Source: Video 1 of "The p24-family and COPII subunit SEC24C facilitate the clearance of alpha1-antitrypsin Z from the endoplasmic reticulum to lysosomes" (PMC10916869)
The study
The authors use cultured mammalian cells to ask how the misfolding Z mutant of the secretory protein alpha-1-antitrypsin (ATZ) is dealt with after it is made in the endoplasmic reticulum (ER), and which proteins take part.

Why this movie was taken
It is an early check of how the tagged ATZ behaves in normal rat kidney (NRK) cells, here with the fluorescent tag at the C-terminus. A live NRK cell co-expresses ATZ-Venus (green, reports where ATZ is) and LAMP1-mCherry (magenta, marks lysosomes). Cells were treated with 250 nM bafilomycin A1, an inhibitor of the vacuolar-type ATPase, and imaged by spinning disk confocal microscopy. Single merged panel; overlap of green and magenta appears whitish. The printed clock runs from 0 to 660 min over 23 frames, so about 30 min apart (the caption says 12 h). No scale bar is visible in the frames seen.

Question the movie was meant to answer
Where is ATZ-Venus relative to LAMP1-marked lysosomes during bafilomycin A1 treatment, and does this change with time?

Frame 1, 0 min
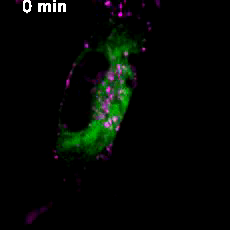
This NRK cell is making a secretory protein that cannot fold properly. ATZ enters the ER lumen during synthesis, and from other work much of it is known to stay there instead of moving on through the Golgi. Retained ATZ can be retrotranslocated to proteasomes, or delivered to lysosomes by ER-phagy or vesicular routes. Lysosomes normally hide such delivery, because the V-ATPase acidifies their lumen, which activates hydrolases and dims Venus. Bafilomycin A1 blocks that pump, so ATZ-Venus that arrives should survive and stay fluorescent. It also impairs autophagosome clearance, and brighter lysosomes could partly reflect unquenching of Venus already inside.

At the start, most ATZ-Venus is in the ER: it fills the cytoplasm as a continuous, cloudy signal, densest beside and beneath the nucleus, which excludes it and appears as a large dark oval. LAMP1 marks many small lysosomes and late endosomes, crowded next to the nucleus where microtubules probably gather them, with others scattered toward the periphery. Several clustered lysosomes look whitish, so some may already hold ATZ, although ER lying against or over them would give the same overlap at this resolution. Others, especially peripheral ones, show LAMP1 with little ATZ. This is the baseline for judging lysosomal accumulation.

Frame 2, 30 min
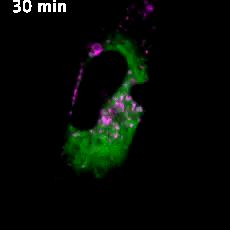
The ER still holds most of the ATZ after 30 min, as a continuous ATZ-Venus signal around the nucleus and through a now broader mass of cytoplasm beneath it. Any transfer to lysosomes is therefore small so far. The cell has changed shape and its lysosomes have regrouped into a more compact cluster beside the lower nucleus, probably through motor-driven transport along microtubules plus cell movement. Individual lysosomes cannot be followed across a 30-min gap.

Several LAMP1 structures now look whitish or grey, including one at the cell edge and one near the upper nucleus. There the ER signal is thin, so overlying ER explains the overlap less easily, and these lysosomes may contain ATZ. Unquenching of Venus already inside could contribute. A larger, ring-like LAMP1 structure at the upper nuclear edge has little ATZ in its centre; it could be a swollen lysosome or a tight cluster. Lysosomes thus remain mixed in ATZ content, with no clear overall rise yet.

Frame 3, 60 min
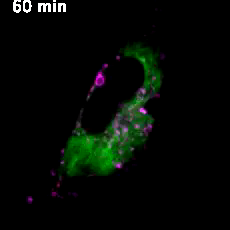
The ER remains the main store of ATZ after an hour, with ATZ-Venus still continuous around the nucleus and dense below it, while the lysosomes redistribute. The compact cluster beside the nucleus has loosened, and LAMP1 structures now lie along the lower cell edge and beyond the ER-rich region, probably in thin cytoplasm. Transport along microtubules, cell movement and focus could all contribute.

Many lysosomes beside the nucleus look greyer, but their LAMP1 signal is also weaker, so the shift does not by itself show added ATZ. More suggestive are the grey structures in the thin strip along the far side of the nucleus, which was mostly LAMP1 alone at 30 min. Little ER is visible there, so some ATZ may have reached those lysosomes, though a thin ER sheet could still overlap them.

The ring-like structure beside the nucleus now has a clear LAMP1 rim, favouring an enlarged lysosome if it is the same one. It shows almost no ATZ, so lysosomal content remains uneven.

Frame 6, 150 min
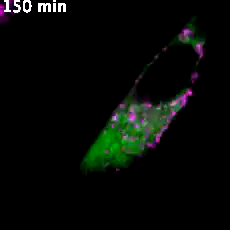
The ER still retains most of the ATZ after 150 min, and lysosomes show no steady gain. If bafilomycin has neutralised them by now, as it usually does within an hour, ATZ delivery is probably slow. ATZ-Venus fills the tapering cytoplasm on one side of the nucleus, including rounded brighter patches without LAMP1, perhaps dense or dilated ER. Many lysosomes lining the cell edge still show mainly LAMP1, while whitish ones lie mostly within ER-rich cytoplasm, where overlap is ambiguous. The thin strip beside the nucleus holds only faint, mixed beads, so it does not strengthen the earlier hint of delivery.

The cell has become spindle-shaped, probably by remodelling its cytoskeleton and adhesions, and the outlying lysosomes are no longer visible. The ring-like lysosome was joined by a second ring, and an irregular cluster with some ATZ overlap now sits at the nuclear tip, where ER also lies. A diffuse grey patch next to the nucleus could be Golgi carrying both proteins or unresolved lysosomes.

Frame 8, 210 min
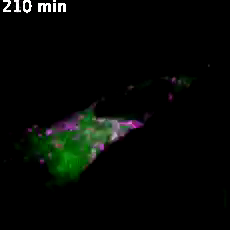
The ER still keeps most of the ATZ while the cell changes direction and shape. By 210 min its tapered end has broadened into a blunt, ER-filled front, and a faint extension with a few small lysosomes reaches out beside it. Most of this happens in the second half of the interval, probably through new protrusion and adhesion at that end and release elsewhere. At 180 min the paired ring-like lysosomes stand out again at the nuclear tip, still almost free of ATZ, so the irregular cluster at 150 min was probably the same pair in another view. By 210 min they are no longer recognisable. The cell has swung round, and most of the ER and lysosomes that rimmed the nucleus have dimmed, so a focal change probably contributes and the nuclear outline cannot be judged.

The clearest ATZ–LAMP1 overlap is a whitish patch beside the nucleus, near where the diffuse grey patch lay at 150 min. It could be clustered lysosomes receiving ATZ, or Golgi carrying ATZ and new LAMP1; packed ER could add to the overlap. ATZ and LAMP1 now coincide slightly more across the cell than before, but a LAMP1-rich band along the opposite margin contains little ATZ, so lysosomes still show no general filling.

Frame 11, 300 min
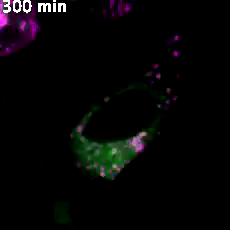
The ER still retains much of the ATZ at 300 min, but the cell's ATZ signal is now less than half of its 180-min level. LAMP1 falls with it, by rather more than half, as the cell draws its front back by 240 min, leaving LAMP1 structures around the margin, and rounds into a compact body by 270 min. Two unrelated membrane systems dimming together points to rounding and a shifted focal plane, not to ATZ being degraded or to lysosomes taking it from the ER.

What does change biologically is where ATZ and LAMP1 lie relative to each other: from 270 min their signals rise and fall together across the cell much more than before. A compact, poorly resolved cell would favour this, but pale, LAMP1-positive lysosomes also stand out within the ER. A lumpy, LAMP1-rich cluster with ATZ overlap sits at the nuclear edge, favouring clustered lysosomes over Golgi there, though it may not be the earlier patch. Lysosomes scattered beyond the nucleus, where ER is sparse, offer a cleaner test: one or two of the nearer ones look pale, while most show mainly LAMP1. ATZ delivery thus remains plausible but uneven.

A thin ER rim outlines a broad nucleus. A neighbouring cell with very strong LAMP1, glimpsed already at 150–180 min, shows little signal in the ATZ channel, so LAMP1-mCherry alone does not make lysosomes look pale.

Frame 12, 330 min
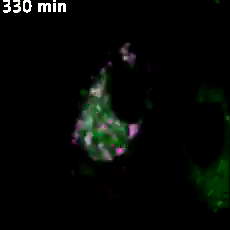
ATZ now overlaps LAMP1 more widely, the best hint so far that lysosomes are gaining ATZ, though the ER remains an important store. At 300 min ATZ-Venus formed a fairly even ER mass with small pale lysosomes in it; by 330 min that mass is a mosaic of ER and larger grey-white patches. The share of ATZ signal lying on LAMP1 structures roughly doubles, from about a quarter to a half. Lysosomes could be collecting undegraded ATZ and swelling or clustering. Both ATZ and LAMP1 also brighten together as the cell turns, so part of the change is more of the cell coming into the focal plane, and image blockiness hides single organelles.

The cleaner evidence is a whitish cluster at the far nuclear tip, where little ER is visible. Relative to LAMP1 it carries about three times the ATZ of the scattered outer lysosomes seen at 300 min, so its lysosomes probably hold ATZ. Those outer lysosomes are gone from view, and some may have gathered there. Filling is still uneven, since two bright clusters near the nucleus and lower margin remain LAMP1-rich.

A neighbouring cell entering view holds ATZ in an ER-like pattern, with a few brighter spots but no evident LAMP1-mCherry, so its lysosomes cannot be judged.

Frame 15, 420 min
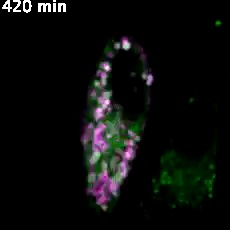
ATZ is now held in two places, and the balance has tipped: by 360 min about three quarters of its signal lies on LAMP1 structures, against about half at 330 min, and this share stays level to 420 min. Discrete, larger LAMP1 bodies stand out from the ER mass at 360 min and fill much of the elongated cell by 420 min. Many are whitish, including compact ones at the nuclear tip and along its sides, where surrounding ER is faint; ATZ there is well above its immediate surroundings, so overlap alone explains it poorly. ER-like ATZ-Venus persists between them and below the nucleus, but dimmer than at 330 min, as expected if ER ATZ is reaching lysosomes that cannot degrade it.

LAMP1 signal nearly doubles between 330 and 360 min. That is probably too fast for new synthesis alone, so a better focal plane and clustering must contribute. Enlargement also fits, since in other cells bafilomycin increases lysosomal volume and LAMP1 protein [PMC7189491]. ATZ content still varies: clusters along one side and at the lower tip are LAMP1-rich with less ATZ, while some elongated bodies nearby carry relatively more.

The cell lengthens mainly after 360 min, spreading its lysosomes along both flanks. The neighbour's ATZ also becomes spottier, consistent with accumulation in vesicles, but without visible LAMP1 these cannot be called lysosomes.

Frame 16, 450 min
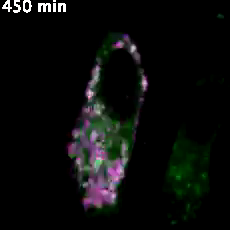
ATZ remains divided between the ER and lysosomes, with no clear further gain over these 30 min. The cell mainly rearranges its organelles: cytoplasm beneath the nucleus bulges to one side, and lysosomes that stood in two flank rows there now mix more with the ER, probably through cell reshaping plus microtubule transport. Beside the nucleus, lysosomes are squeezed into narrow strips along both sides. Many there are still whitish although the surrounding ER signal is weak, so persistence of the overlap after this reshuffling favours ATZ inside them over chance overlap.

The cluster at the cell's lower end still looks LAMP1-rich, but its ATZ signal is close to that of the average lysosome here, so its appearance reflects dense LAMP1 more than an absence of ATZ. Above it, one bright ATZ patch shows less LAMP1; this could be dense ER or a vesicle not yet fused with a lysosome, but image blockiness prevents a choice. ER-like ATZ-Venus persists under the nucleus, so that store is not exhausted. The neighbour keeps its ATZ spots over a diffuse ER-like signal.

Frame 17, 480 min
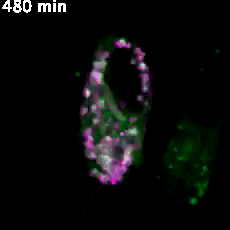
ATZ stays split between the ER and lysosomes, and the lysosomal share is now easier to see because the cell has shortened. Its lower end has pulled in toward the nucleus, probably by contraction and loss of adhesion there, while the cytoplasm along one nuclear flank has widened. The narrow strips of lysosomes have become separate, plump LAMP1 bodies, many whitish where little ER is visible, which supports ATZ inside them. Their larger size fits swelling of neutralised lysosomes, although clustering or focus could contribute.

Below the nucleus, a large pale ATZ–LAMP1 mass surrounds a darker centre. It could be lysosomes packed around a vacuole, or one enlarged compartment, but compaction also increases overlap, so it does not prove new delivery. The lower tip remains LAMP1-rich, and dim ER-like ATZ persists between lysosomes. The bright ATZ patch poor in LAMP1 is no longer recognisable; its fate cannot be told. In the neighbour, ATZ spots stand out more, with a larger round body at its lower end.

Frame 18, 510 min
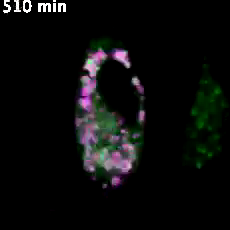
ATZ now sits more clearly in lysosomes, with the ER as a smaller but persistent store. Along one nuclear flank, the separate LAMP1 bodies have become a nearly continuous arc of large, bright ones reaching the nuclear tip. Many are whitish although little ER is visible around them, and one has a concentrated ATZ spot, perhaps a dense deposit or a newly fused vesicle. Lysosomes on the opposite flank are fewer, so regrouping, and not only swelling or new delivery, probably built the arc.

The lower end is no longer dominated by LAMP1-rich lysosomes: those there are paler, consistent with more ATZ, although others may have replaced them. The pale mass around a dark centre has broken into patches, favouring packed lysosomes over one giant compartment. ER-like ATZ-Venus persists beside the nucleus.

The neighbour has moved and narrowed; its ATZ is now more spotted over a diffuse ER-like background, suggesting vesicular accumulation, though focus or compaction could contribute.

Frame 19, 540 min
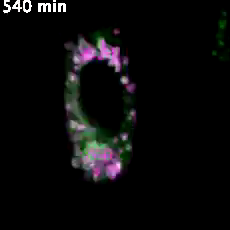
ATZ remains in both lysosomes and the ER, with no clear net gain in lysosomes; the main event is another redistribution. The lysosomal arc along one nuclear flank has broken up, leaving small pale bodies beside a smooth, ER-like ATZ band, while bright LAMP1 clusters now crowd the nuclear tip and lower end. These clusters are among the most LAMP1-dense in the cell, yet their ATZ is at or slightly above the level of the average lysosome, so they are loaded rather than empty. Microtubule transport and cell reshaping probably moved them, and a focal shift could add to the change. This supports regrouping as a major cause of the earlier arc.

On the opposite flank, a whitish lysosome still lies next to a LAMP1-rich one with less than half its ATZ signal, as at 510 min. If they are the same pair, neighbouring lysosomes keep different ATZ loads for at least 30 min, perhaps because they receive different amounts and rarely mix contents.

Below the nucleus, dense ATZ borders and overlaps the LAMP1 cluster, so ER and lysosomes cannot be separated there. The ATZ concentration within the arc is no longer recognisable. The neighbour has moved largely out of view.

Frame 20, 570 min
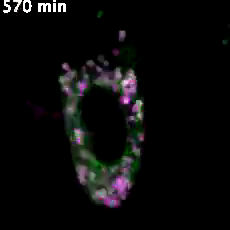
ATZ remains in both stores, and lysosomes still hold the larger part of it, without a further gain. The bright ATZ patch under the nucleus has given way to a dimmer, ER-like network with pale LAMP1 bodies in it; ER spreading, a focal change or transfer to lysosomes could each explain this, but since the lysosomal share of ATZ slips slightly, transfer is the least supported. The LAMP1-dense crowd at the nuclear tip has broken into many whitish or grey bodies with little ER around them, so these probably contain ATZ. The crowd was already loaded at 540 min, so its break-up looks like dispersal of filled lysosomes, not new filling.

Nucleus and lower cytoplasm have shifted together, by migration or by a shift of the field, while a few LAMP1 bodies remain beyond the opposite end in very thin cytoplasm.

LAMP1-dense clusters at one nuclear shoulder and the lower end hold as much ATZ as the average lysosome or more. Unevenness is clearer on the shoulder's own flank, where an ATZ-rich body again abuts a dimmer, LAMP1-dominated one; their arrangement differs from 540 min, so they may not be the same pair.

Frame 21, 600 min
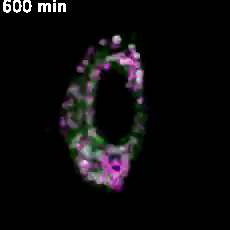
ATZ remains in both stores, and lysosomes now hold much of the brighter ATZ signal, though a further gain over this interval is not clear. At the far nuclear tip, rounded LAMP1 bodies, including a bright whitish one, are separated by gaps with little ER, so they probably contain ATZ. An intensely whitish body in the LAMP1-rich cluster along one nuclear shoulder may be heavily loaded, but crowding could also brighten it.

The LAMP1-rich material at the lower end now surrounds small dark spaces with little ATZ inside. These could be swollen lysosomes with ATZ-poor lumens or lysosomes packed around vacuoles, and image blockiness prevents a choice. Paler, ATZ-richer bodies lie beside them, so loading is still uneven.

Dim ER-like ATZ persists between lysosomes, especially in the widened flank, with a brighter patch beneath the nucleus. The nucleus and lower cytoplasm have moved back toward the tip, so the two successive shifts largely cancel and show no sustained migration.

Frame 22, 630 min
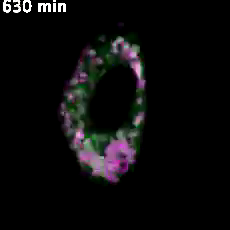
ATZ stays divided between the ER and unevenly loaded lysosomes, with no clear net gain; mainly, the lysosomes regroup. The LAMP1-rich material at the lower end has gathered into a broader, rounder mass that still encloses two small dark spaces poor in ATZ. Similar spaces in nearly the same place 30 min apart favour real vacuoles or swollen lysosomal lumens over chance gaps, although image blockiness still hides their membranes. This mass remains LAMP1-rich while a paler, ATZ-richer band lies beside it, so ATZ does not seem to even out across the lysosomal population, perhaps because fusion and delivery are limited.

Along the thin nuclear flank, a whitish body now stands out where there was only a faint one, and pale bodies partly ring a dark centre at the far tip. Little ER surrounds them, so they probably hold ATZ, but may have moved in already loaded. Dim ER-like ATZ persists in the wider flank and beneath the nucleus, so that store is still not exhausted after 10.5 h.

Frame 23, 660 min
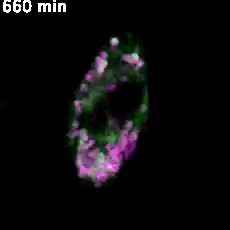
ATZ ends the movie divided between a reduced ER pool and many unevenly loaded lysosomes, and this last interval mainly regroups them. The rounded LAMP1-rich mass at the lower end has spread across that whole end as LAMP1-rich and whitish bodies, one partly ringing a dim centre. The two dark spaces are gone, so long-lived vacuoles there now look less certain. Along the thin nuclear flank, most LAMP1 bodies have left an ER-like ATZ strip, while larger bodies line the opposite edge. A whitish body at the far tip and an ATZ-rich spot against LAMP1 nearby probably mark loaded lysosomes, although the spot could be a docked vesicle.

The dark nuclear area is now tilted and crossed by a faint strand carrying some LAMP1; a folded or rotated nucleus, an adjacent vacuole or a focal shift could explain it.

Over 11 h, ATZ moved from mostly ER-like to mainly on lysosomes: ER-like signal is about half its starting level, while the cell's total ATZ is not lower than at the start. That fits transfer with blocked degradation, most of it visible by 360 min. Unquenching of Venus alone fits poorly, because bafilomycin neutralises lysosomes within about an hour in other cells [PMC7189491]. Without an untreated cell, the movie cannot separate bafilomycin's effect from time.

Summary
ATZ misfolds in the ER, where much of it is known to be retained. In other cells its monomers go to proteasomes, while polymers reach lysosomes through ER subdomains or vesicles that fuse with them [PMC11169228]. Bafilomycin A1 blocks lysosomal acidification, so ATZ-Venus arriving there should escape degradation and stay fluorescent. At 0 min ATZ fills a continuous ER-like mass beside and beneath the nucleus, and the small LAMP1-marked lysosomes carry little clear ATZ. Through 210 min the ER remains the main store while the cell moves and changes shape. From 240 to 300 min ATZ and LAMP1 dim together as the cell rounds and the focal plane probably shifts; both recover by 360 min, so this is not ATZ loss. The real change comes between about 270 and 360 min: the share of ATZ signal on LAMP1 structures climbs from about a quarter to three quarters, and ER-like ATZ falls to about half its starting level. Afterwards lysosomes mainly regroup, and that share stays near 65–80% to 660 min. Total ATZ signal ends no lower than it began, which fits transfer with blocked breakdown.

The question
ATZ-Venus lies mostly in the ER at first and later mainly on LAMP1-marked lysosomes, so its location does change with time. The cleanest evidence is LAMP1 bodies away from the ER: their ATZ-to-LAMP1 signal ratio is about 0.16 in the first hour, close to that of a LAMP1-rich neighbour with little ATZ (0.11–0.15), but 0.7–0.9 from 360 min. ER overlap and bleed-through therefore cannot explain the shift. Unquenching alone fits poorly, because bafilomycin neutralises lysosomes within about an hour in other cells [PMC7189491], whereas ATZ rises after several hours. The companion movies agree: a cell with the tag at the other end and a control-shRNA cell both gain overlap over hours, while a bafilomycin-treated cell lacking TMP21 does not show a lasting gain. These are single cells. The movie answers clearly for where ATZ goes, but not by which route, and without an untreated cell it cannot isolate bafilomycin's effect.

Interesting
Lysosomes load unevenly, but less than their appearance suggests. Many LAMP1-rich clusters, as at the nuclear tip at 540 min, hold average or higher ATZ and simply have more LAMP1. Real differences remain, such as adjacent bodies at 540 min differing more than twofold in ATZ. I am fairly sure of the unevenness, but not of its cause. Rapid single-lysosome tracking with a pH sensor and an endocytosed dextran would test whether delivery favours some lysosomes.

LAMP1 signal roughly triples and its bodies look larger, mostly by 360–420 min. Lysosomes may swell and retain membrane protein, as bafilomycin is known to cause elsewhere [PMC7189491], but the near doubling within 30 min also needs focus or clustering. I am moderately sure of the enlargement. Electron microscopy and volume measurements with and without bafilomycin, in cells with and without ATZ, would help.

Concentrated ATZ spots sit against LAMP1 bodies, as near the far nuclear tip at 660 min, and a neighbour without visible LAMP1-mCherry also turns spotty between 330 and 420 min. They could be vesicles awaiting fusion, ER subdomains or deposits inside lysosomes; my confidence is low. Faster super-resolution imaging with ER, ER-exit and autophagosome markers, plus blocking ER-phagy or fusion, could distinguish these.

